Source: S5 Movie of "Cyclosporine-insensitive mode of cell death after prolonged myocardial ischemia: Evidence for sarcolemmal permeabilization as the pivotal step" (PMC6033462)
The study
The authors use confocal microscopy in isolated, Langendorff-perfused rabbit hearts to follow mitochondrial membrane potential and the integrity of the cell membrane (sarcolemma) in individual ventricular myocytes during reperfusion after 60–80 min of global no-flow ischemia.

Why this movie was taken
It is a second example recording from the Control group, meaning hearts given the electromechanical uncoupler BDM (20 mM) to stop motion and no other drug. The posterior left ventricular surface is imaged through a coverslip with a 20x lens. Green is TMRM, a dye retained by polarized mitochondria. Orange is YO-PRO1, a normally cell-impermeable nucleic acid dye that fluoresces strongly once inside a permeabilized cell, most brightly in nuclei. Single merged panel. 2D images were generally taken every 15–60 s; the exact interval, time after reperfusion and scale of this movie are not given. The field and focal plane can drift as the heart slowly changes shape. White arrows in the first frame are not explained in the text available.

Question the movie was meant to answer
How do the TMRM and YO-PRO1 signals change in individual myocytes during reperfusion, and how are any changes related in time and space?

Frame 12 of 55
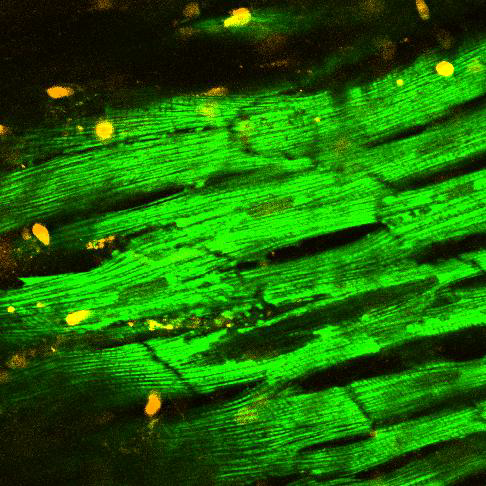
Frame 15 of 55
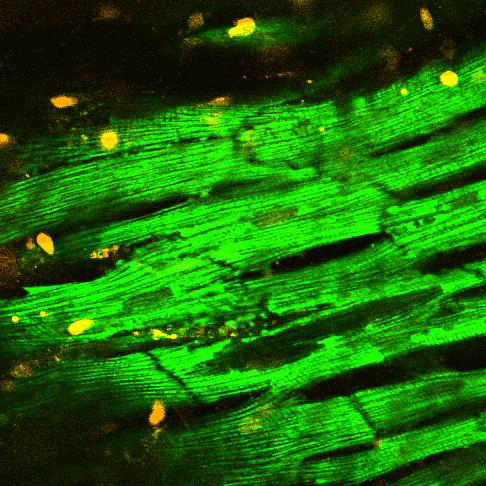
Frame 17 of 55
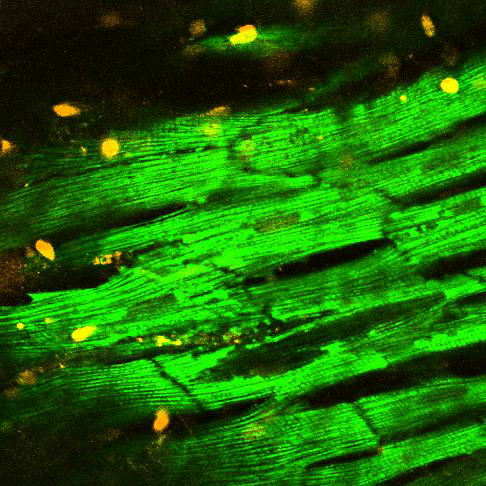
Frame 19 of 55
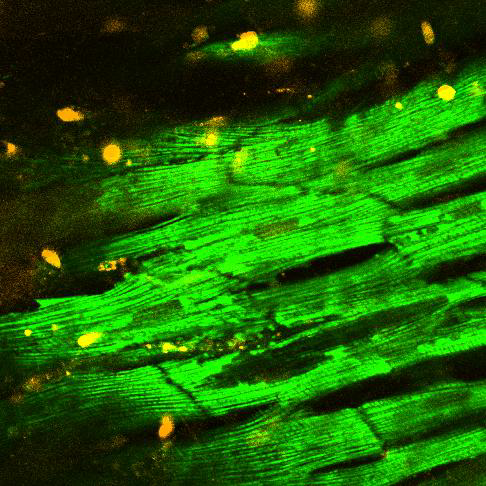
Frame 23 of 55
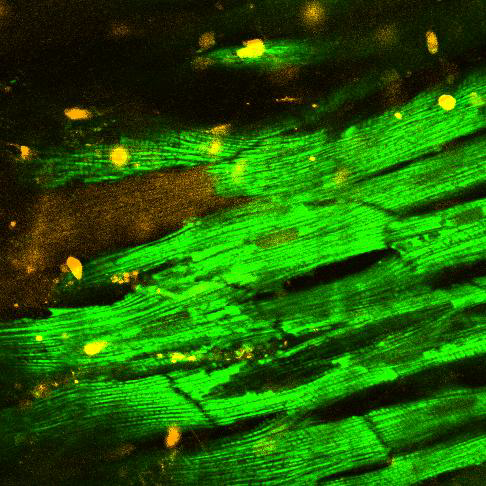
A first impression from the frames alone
Mitochondrial depolarization crosses one myocyte as a two-phase wave: a slow graded fade, then a sharp front. TMRM first fades as a gradient over the far half of the cell (frames 16-19). A ragged, sharper front then crosses the remaining energized stretch by frame 22. A single permeability-transition wave need not change character in mid-cell. The change coincides with the first visible YO-PRO1 haze, so the slow phase may be local mitochondrial failure or inward-diffusing calcium, and the fast phase may be driven by sarcolemmal failure. The true origin may lie outside the field, and tilt of the section adds some dimming.

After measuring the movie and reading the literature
Dying heart cell fades first, then front sharpens
In one reperfused heart muscle cell (1 of 1 in this movie, 0 of 2 in the other movies tested), mitochondrial dye first dims as a broad gradient at one end and is then lost behind a steeper edge; the paper's own supplementary figure already shows this sequence for this cell.

One cell carries this finding, and the tests that would show its cause (calcium, raw channels, z-stacks, faster sampling) cannot be run here. The repeat test came out against it: 0 of 2 cells in the other movies.

A ventricular myocyte that dies about two hours into reperfusion loses its mitochondrial dye from one end to the other. The first reader saw a slow graded fade and then a sharp front. In this cell (1 of 1) the change of shape is there. With the YO-PRO1 share removed and frames registered, TMRM in the left quarter falls to 0.67, 0.57, 0.36 and 0.16 in frames 16-19, while the right quarter stays near 1.0 through frame 20. The 20-80% distance is 42 um in frame 19, then 13, 10 and 5 um. Local loss takes 3.4-4.6 frames in the left half and under one frame near the far end.

Several measurements pull the other way. In the upper sub-strip the front widens again in frame 21, from 15 to 21 um, and the steepest local slope changes only modestly. The left end had already dipped to 0.92 and recovered. Adjacent strips stay at 0.88-1.14 in frames 16-17, but a lower-left patch brightens and the strip above dims in frames 18-20. A shift of the section may therefore add to the early width.

A faster second phase is not supported: steps are uneven, averaging about 15 um per frame, and do not grow after dye entry. A steady front with shrinking width fits better than one of fixed width. In S2 and S3 the last stretch goes as a near-uniform fade.

The best account, at about even odds, is one wave entering from the field edge that steepens as the cell fails. Membrane defect, calcium entry and pore opening are untested, and the wave's origin is out of view. Two mechanisms, or a tilted section, remain possible.

The paper already displays the sequence. S7 Fig shows this cell over these five minutes, Fig 4E plots its late front and S4 Fig #13 its average. The text read describes waves from a cell end that await explanation, not two phases. What is left is small: dye entry trails TMRM loss at 5 of 5 near positions and precedes it at 3 of 3 far positions, within this single cell.

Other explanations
1. Two mechanisms: slow local mitochondrial failure, then a phase driven by sarcolemmal failure (first reader). FOR: width and fall time shorten within one or two frames of visible dye. AGAINST: no speed-up, 0 of 2 repeats. UNTESTED: calcium. Probability 0.2.
2. A constant front seen through an oblique or deeper section at the left. FOR: left baseline dimmer (112 against 196), an object comes into view near frame 18, lower-left patch brightens, strip above dims in frames 18-20. AGAINST: adjacent strips are 0.88-1.14 in frames 16-17 while the left quarter loses 33-43%. UNTESTED: no z-stack. Probability 0.25.
3. TMRM redistribution or surface depolarization alone. AGAINST: the paper argues surface potential spreads effectively instantaneously along a myocyte. FOR a minor role: TMRM ahead of the front reaches about 1.15 (a check plot). Probability 0.05.
4. Bleaching or clipping. AGAINST: near-total loss is confined to the dying cell and about 2% of green pixels saturate. Negligible.

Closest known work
NEAREST, OPENED: PMC6033462 (source). Same cell and same sequence in S7 Fig; what is left as new is only the measurement of front width and position over time, in 1 cell.
PMC9842683 (opened, excerpts): saponin-permeabilized perfused rat hearts; TMRM lost sporadically in individual myocytes, Ca2+ waves at 117.8 um/s confined to cells; no TMRM front width in the excerpts.
PMC7519669 (opened, excerpts): model of ROS-induced ROS release with depolarization and repolarization waves lasting seconds; differs in being reversible and far faster.
PMC6366697 (search result only): chronology of critical events in neonatal rat myocytes on reperfusion.
PMC2813265 (search result only): reaction-diffusion model of ROS-induced ROS release.
A study the source cites as reference 23 for propagating TMRM loss was not found in the open collection.

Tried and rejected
Faster second phase: not supported; steps of 9, 20, 15, 21, 7 and about 17 um. Focus drift as the full cause of the frame 16-17 fade: unlikely from adjacent strips, but not excluded as a contributor, since a lower-left patch brightens and the strip above dims in frames 18-20. Repeat in S2 and S3: 0 of 2. In S2 the left stretch falls almost uniformly (210, 97, 26 in frames 10-12); in S3 the right end goes first (frame 23), then the rest fades together (161, 77, 14 in frames 24-26). Locally tracked patches partly disagree with the strips above the cell, probably through tracking error. Texture CV at low signal was noise-dominated. Frames 1-5 are identical on summary statistics and were not used.

